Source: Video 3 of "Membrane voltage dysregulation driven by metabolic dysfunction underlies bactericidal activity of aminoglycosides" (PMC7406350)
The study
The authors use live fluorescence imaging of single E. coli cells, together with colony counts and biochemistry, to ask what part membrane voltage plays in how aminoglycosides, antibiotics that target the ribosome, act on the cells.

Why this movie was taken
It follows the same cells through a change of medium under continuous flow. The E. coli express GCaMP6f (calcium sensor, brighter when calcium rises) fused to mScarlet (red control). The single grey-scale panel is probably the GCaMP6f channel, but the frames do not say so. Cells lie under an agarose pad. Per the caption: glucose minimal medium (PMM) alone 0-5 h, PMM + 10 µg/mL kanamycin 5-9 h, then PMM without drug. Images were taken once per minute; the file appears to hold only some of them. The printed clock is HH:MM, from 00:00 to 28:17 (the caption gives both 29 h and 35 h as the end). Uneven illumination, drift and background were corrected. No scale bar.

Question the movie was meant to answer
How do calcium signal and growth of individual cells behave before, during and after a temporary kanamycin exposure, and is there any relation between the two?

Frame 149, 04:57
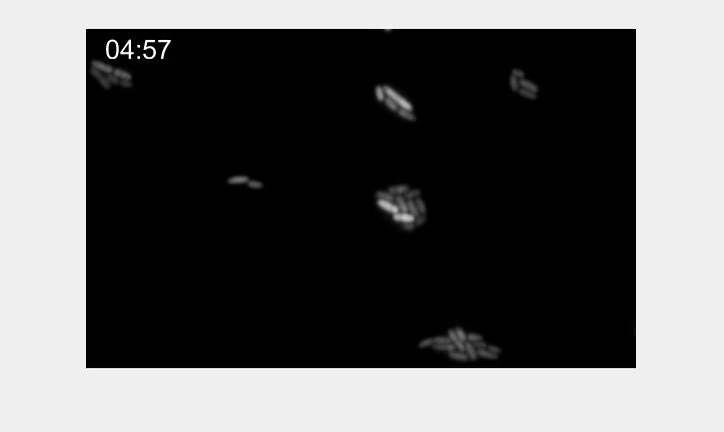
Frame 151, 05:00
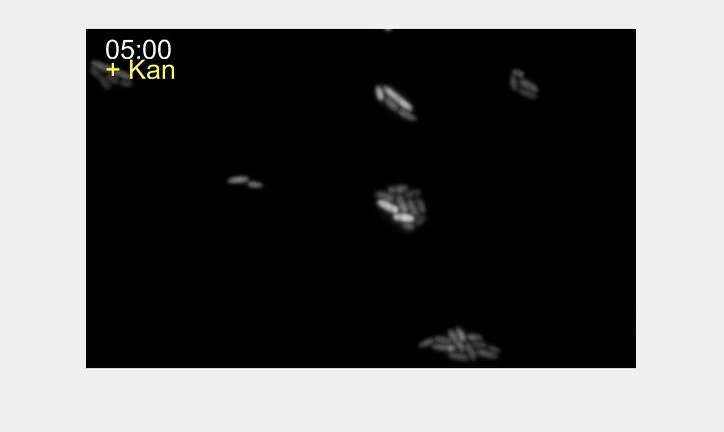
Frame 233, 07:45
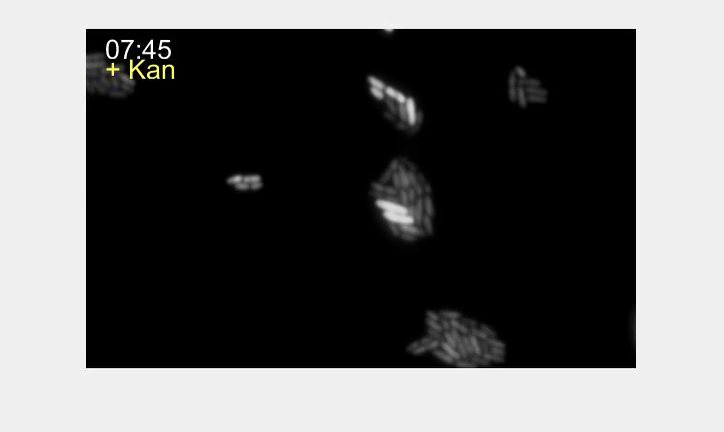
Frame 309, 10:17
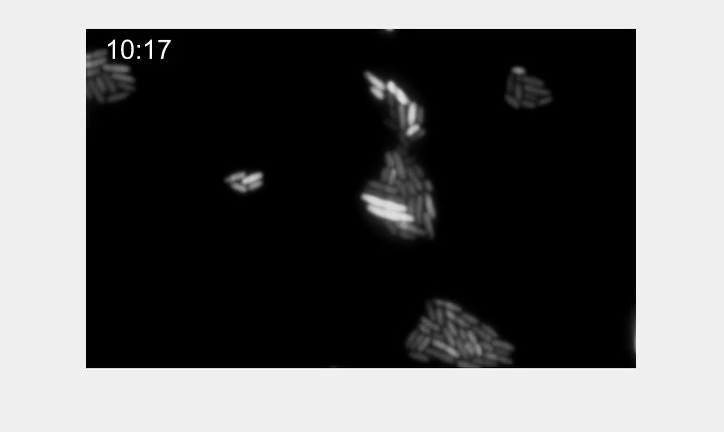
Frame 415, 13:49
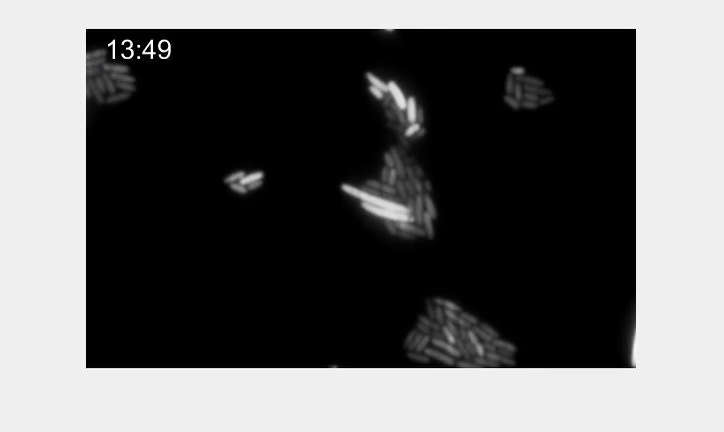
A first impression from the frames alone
Near-identical touching bright cells take opposite fates after the same exposure. The two cells appear end to end at about 04:00, so they are probably sisters. They brighten together, lengthen at similar slow rates through the kanamycin period and lie in contact under the same medium. After about 10:30 one keeps elongating and founds a lineage, while the other nearly stops. Shared drug, position, brightness and growth history cannot explain the split. It probably reflects a small difference in retained drug, ribosome damage or voltage history close to a threshold, or asymmetry inherited at division, such as old pole against new pole.

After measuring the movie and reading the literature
Matched bacterial sisters split when one starts flickering
In one pair of bacterial cells that look like sisters, both grew alike through a four-hour antibiotic exposure, until one flickered in brightness for several hours and nearly stopped growing while its steadier partner kept growing and founded a new family.

Aminoglycosides leave most E. coli unable to divide, yet a few resume after washout. The first reader saw two bright touching cells with opposite outcomes. The split is real in this one pair, but the published criterion for drug-induced calcium transients, applied approximately to this compressed video, is not met by the arrested cell (1 frame above 7-fold). What follows is therefore a resemblance to the published state, not an identification.

The two are probably sisters. A constricted cell at 02:44 is replaced, after black frames, by two cells end to end at 03:20. They stay closely matched: 17.4 and 15.6 pixels long at first, 44.5 and 44.8 as kanamycin is withdrawn, 49.5 and 51.0 at 9.75 h. Both elongate throughout exposure.

The lower cell then fails. Its elongation drops at least threefold at 10.4 h (10.1-10.7), or 10.9 h judged from its free tip, while its partner's tip continues. The partner filaments, divides near 18 h and founds a lineage. The arrested cell creeps from 48 to 71 pixels by 28 h without a completed division seen.

From about 9 h the lower cell also flickers. At 10-12 h its brightness fluctuation is four to seven times that of its touching sister, hour by hour, in stripes confined to it. Over 10.5-14 h the ratio is 2.6, block-swap p = 0.008. The same kind of measure rises in the kanamycin movie and falls in the untreated one.

Several results limit this. The excess lapses at 15-19 h while the cell remains arrested, although the paper's own treated traces also come and go. The recovering cell has noisier hours at 12 and 16 h. The lower cell was noisier for a time before drug (4.2-5 h) and in flank pixels at 6.1-7.5 h. Onset varies from 9.0 to 10.2 h with filter length, and its intervals overlap the growth break, so order is unproven. Of two other regions, one slows as flicker rises and one slows without it.

The source paper already states the rule: none of 35 recovered cells showed drug-induced transients, and cells with transients did not regrow. A follow-up reports calcium diverging before growth in populations. What remains new is one closely matched sister pair divided across that rule.

The cause is untested. Crowding is unlikely, since the arrested cell's tip faces open space; pole age cannot be assigned; retained drug, ribosome damage and voltage are not measured here. Raw per-minute two-channel data over many sister pairs would decide.

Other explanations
1. Slowing precedes or causes the flicker. Order intervals overlap. 0.35, not exclusive of the best explanation.

2. B's arrest is independent of the flicker, which is a temporary episode. For: flicker lapses at 15-19 h while B stays arrested; published criterion not met. Against: coincidence in time at 10-11 h. 0.25.

3. Pole age, or an inherited difference. Polarity precedes the movie. For: B noisier before drug at 4.2-5 h; old daughters carry more aggregates (search abstract). Against: no consistent elongation difference for 6 h. 0.2 as underlying cause.

4. A has transients hidden by display compression. For: A rises at 12 and 16 h. Against: its dimmer outer end lacks B's stripes. 0.15.

5. Crowding stops B. Against: B's left tip faces empty background and was advancing at 6.6 px/h. 0.05.

6. Not sisters: division frames are black; constricted mother and end-to-end placement favour sisterhood. 0.05-0.1.

7. Imaging artefact. Against: stripes confined to B beside steady A, and the measure separates treated from untreated movies. For: A and B covary in flank pixels, r about 0.5. 0.07.

8. Genetic resistance in A: the paper found recovered cells sensitive on re-exposure; not tested for this cell. 0.03.

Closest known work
Nearest: PMC7406350 (source; passages, Fig. 3 and two supplements opened): transients mark non-regrowing cells and recovered cells lack them. Left as new: one matched sister pair split across that rule, with the growth break dated to about 1.4-1.9 h after washout.

PMC8148219 (opened, passages): under kanamycin, calcium dynamics diverge before cell area at population level (under 50 against 131 min), with variable single-cell onset. Differs: sensitive versus resistant strains under drug; no sister comparison or washout recovery found in the passages.

PMC12074638 (opened, passages): growing cells persist after ampicillin or ciprofloxacin; one sibling pair BOTH survived. Differs: other drugs, opposite sibling result.

PMC6147132 (opened, passages): sister cells of a minC mutant under streptomycin; minicell shedding alters daughters' doubling time. Differs: mutant, continuous drug, no calcium.

PMC9173744, PMC11578582 (abstract openings only): heterogeneous accumulation; old/new daughter ribosome asymmetry. Candidate causes only.

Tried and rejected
Single-threshold LoG masks fragmented B's inner end after about frame 289; replaced by ridge tracing. A's inner end is ambiguous after about 11 h and before 7 h (ridge bands mix, giving a spurious -2 px/h at 6.1-7.2 h), and its outer tip leaves the sampled window after about 25 h; A is judged from its free tip and early blob fits. The 5-sigma flank onset test was too noisy to date onset. The change point depends on filter length, 9.0-10.2 h, so the single value 10.2 h was dropped. The frame-wise p was replaced by a block-swap p. The claim of no pre-split flicker difference was dropped. The top-right colony gave no flicker rise.

